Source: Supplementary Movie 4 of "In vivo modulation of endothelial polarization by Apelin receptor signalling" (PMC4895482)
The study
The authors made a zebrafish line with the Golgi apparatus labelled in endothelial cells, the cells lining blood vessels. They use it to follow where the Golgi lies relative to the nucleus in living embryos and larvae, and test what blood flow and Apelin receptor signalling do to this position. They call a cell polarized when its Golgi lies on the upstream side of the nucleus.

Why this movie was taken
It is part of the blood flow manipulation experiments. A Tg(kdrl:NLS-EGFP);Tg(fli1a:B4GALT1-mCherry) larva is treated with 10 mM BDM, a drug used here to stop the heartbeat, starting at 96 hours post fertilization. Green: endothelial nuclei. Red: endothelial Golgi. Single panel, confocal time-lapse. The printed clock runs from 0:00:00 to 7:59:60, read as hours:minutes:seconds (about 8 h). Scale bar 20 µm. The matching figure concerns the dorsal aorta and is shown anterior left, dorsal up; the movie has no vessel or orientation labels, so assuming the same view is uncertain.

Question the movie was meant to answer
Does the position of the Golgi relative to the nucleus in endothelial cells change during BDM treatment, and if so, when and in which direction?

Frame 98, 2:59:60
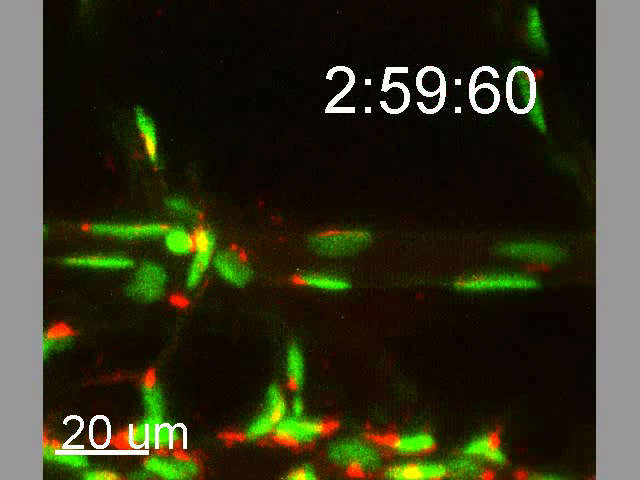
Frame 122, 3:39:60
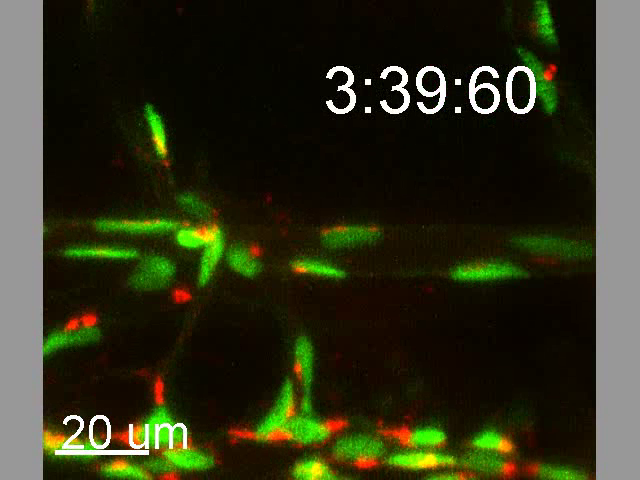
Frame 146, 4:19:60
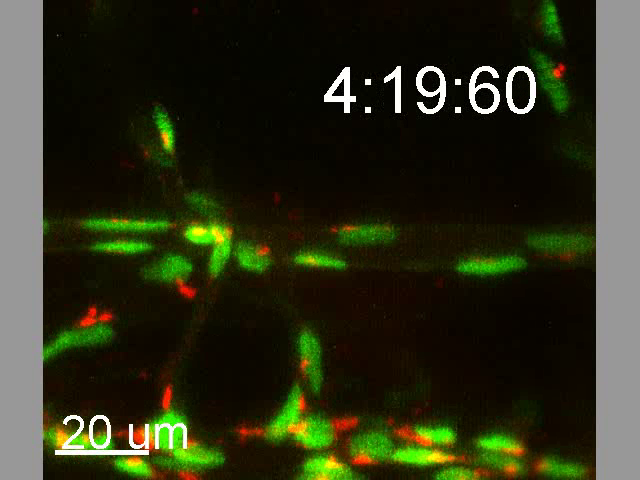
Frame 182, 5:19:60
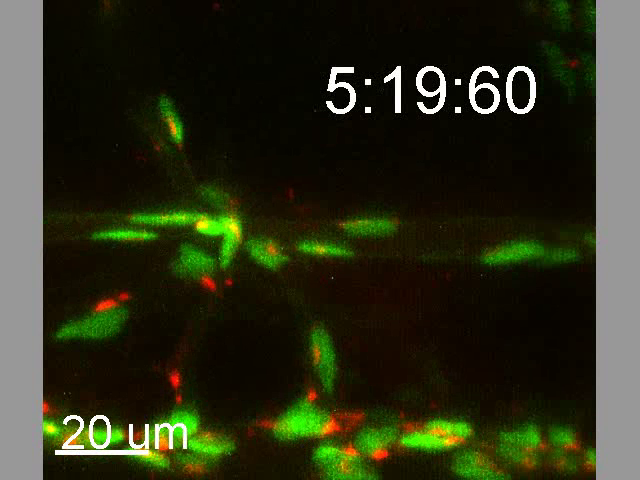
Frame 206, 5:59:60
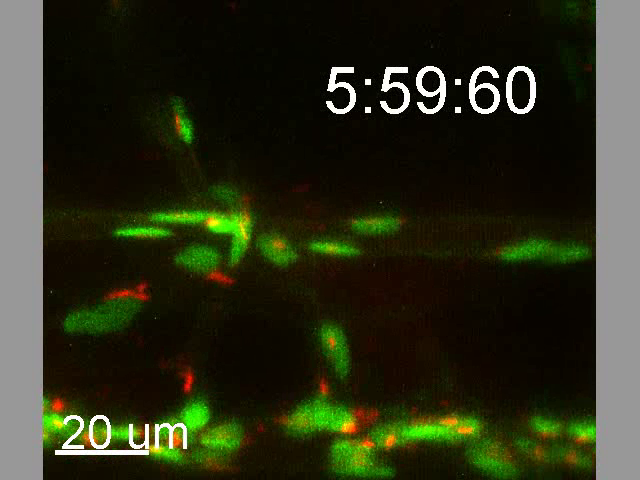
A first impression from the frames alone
Two-stroke, Golgi-first nuclear translocation in a heart-arrested larva. Frames: from 3:40 the Golgi sits on the aorta-facing side of this nucleus, first as several puncta, then as a long strip. At 6:59:60 the strip leads and the nucleus is bent. At 7:19:60 the Golgi is one compact body and the nucleus is drawn out with a narrow front and a bulbous rear. By 7:39:60 the nucleus is a thin rod, and by 7:59:60 a faint nucleus, probably the same one, lies along the lower aortic wall with the Golgi broken up beside it. Knowledge: in neurons and other cells squeezing through tight tissue, the centrosome and Golgi advance first and the nucleus follows in a jump. Inference: this cell performs such a cycle, and Golgi compaction coincides with the nuclear jump. The nucleus moves more than 10 µm within about 40 min in 10 mM BDM, so the force may come from microtubule motors or from myosin that BDM spares. It also means the Golgi's side can change because of the migration phase rather than flow.

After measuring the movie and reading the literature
Golgi leads, then a stretched nucleus jumps forward
In one cell with vessel-type labels, in one zebrafish larva given a heart-stopping drug, the Golgi moved about 8 µm ahead, the nucleus then stretched to about 27 µm, and its rear advanced about 17 µm within one 20-minute interval.

This is one cell, making one move, in one larva; confinement, cell type and motor could not be tested. Within that limit, the first reader's description holds.

The cell enters from the left at about three hours as a broad nucleus between vein and aorta, with a bright Golgi on its aorta-facing side. The film has only about 25 distinct images, one every 20 minutes, so the event rests on about five.

Measured against a tracked aortic branch point, the nuclear rear stays within about 3.5 µm from 4:59 to 7:19. The Golgi advances 8.3 µm between 5:59 and 7:19, widening its distance from the nucleus to 12.4 µm, and condenses from 9.7 to 4.3 µm long. The Golgi then slows. The nucleus bends, narrows to about 4 µm in its front half while the rear half is about 6 µm wide, and becomes a rod 26.8 µm long. In the last interval its rear advances about 17 µm, beside the Golgi under the aorta. Landmarks moved at most 2.1 µm per interval over this stretch.

Is the last nucleus the same one? The old site empties, green at the destination rises, and the Golgi is nearly continuous. Against this, the nucleus as masked at the end is smaller and dimmer, overlaps its neighbours, and the rise lies in the neighbour's box. The cell also loses signal faster than that neighbour, so movement in depth may contribute to its shape.

Compaction precedes release of the rear. The mechanism proposed is not supported: BDM is known as a poor blocker of non-muscle myosin II, and in neurons with this cycle blebbistatin slows both Golgi and cell body. Lymphatic and venous identity are about equally likely. The cell says nothing about the aortic cells scored by the paper.

The complete move appears in 0 of 3 other movies. Golgi-first advance appears in 2 of 3, including a vein-side cell whose nucleus lengthens to 15.2 µm on entering a vessel. There is no untreated film of this age.

The paper reports Golgi-leading migration. Figure 3i, from this larva, omits the cell and ends before the jump; Supplementary Fig. 4 follows intersegmental cells only. Golgi-first, two-stroke movement is established in neurons. What remains is a striking single example, in a cell type and setting for which my searches found no report.

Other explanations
1. Different nuclei, or another cell's Golgi (~8%). For: 20-min gap, overlap at f278, smaller masked nucleus (70 against 126 µm²). Against: Golgi continuity from f98, N2 keeps its own Golgi, old site empties and destination green rises.
2. Passive dragging by the collapsing aorta (~5%). For: the aorta narrows. Against: landmarks move at most 2.1 µm in the last intervals; the Golgi moves before the nucleus.
3. Rotation or depth movement of a flat nucleus as the main cause of shape change (~10%; some contribution likely). For: area rises 106 to 139 µm² while integrated green falls 162 to 115, total falls 42%. Against: bend, wide rear with narrow front, and rear jump.
4. Non-endothelial, for example blood-lineage, migratory cell (~10%). For: isolated, dim green. Against: bright fli1a Golgi, long stationary phase. Not excluded.
5. Death or fragmentation (~3%). Against: one nucleus throughout; Golgi signal persists.
6. Drift, bleaching, codec, repeated frames (<2%): checked. Rivals overlap, so figures do not sum to 100.

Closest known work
PMC4895482 (source; passages and figures opened). Same: Golgi leads in migrating zebrafish ECs. Differs: no anchored-rear, stretch and jump reported.
PMC4289176 (opened, passages; nearest for the cycle). Same: two-stroke Golgi-then-nucleus movement with Golgi and nuclear labels. Differs: cultured cerebellar granule neurons, many cells; blebbistatin slows both movements, so it gives no support to a myosin-free reading.
PMC8318303 (opened, passages). Same: EC nucleus migration in zebrafish and the same Golgi reporter. Differs: caudal vein pruning, 44-60 hpf; no Golgi-first jump in the passages read, and 19 of 22 venous ECs there lacked polarity against flow.
Not opened, abstract only: PMC5898915 (EC polarity, microtubules), PMC13661264 (confined zebrafish neural crest nuclei), PMC9042226 (zebrafish lymphatic migration).
Left as new: one example of the stretch-and-jump form in a fli1a/kdrl-labelled cell in a living larva.

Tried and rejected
Drift or shrinkage as cause: rejected by tracked landmarks. Repeated frames as false motion: ~25 real images, event spans five. First segmentation merged or lost the nucleus; redone, where f98-f158 are contaminated by the image border and unused (the f98 Golgi match is wrong). Dimming as lymphatic evidence: aortic and N3 nuclei dim too (220 to 163; 141 to 110), though less than this cell; not used, as depth could explain it. Golgi/nucleus ratio as cell-type proof: N2 similar though weaker. Automatic tracking in Supplementary Movie 3 was cluttered, used only with the images. Searches on BDM and myosin, lymphatic kdrl and endothelial nuclear jumps gave no direct match.

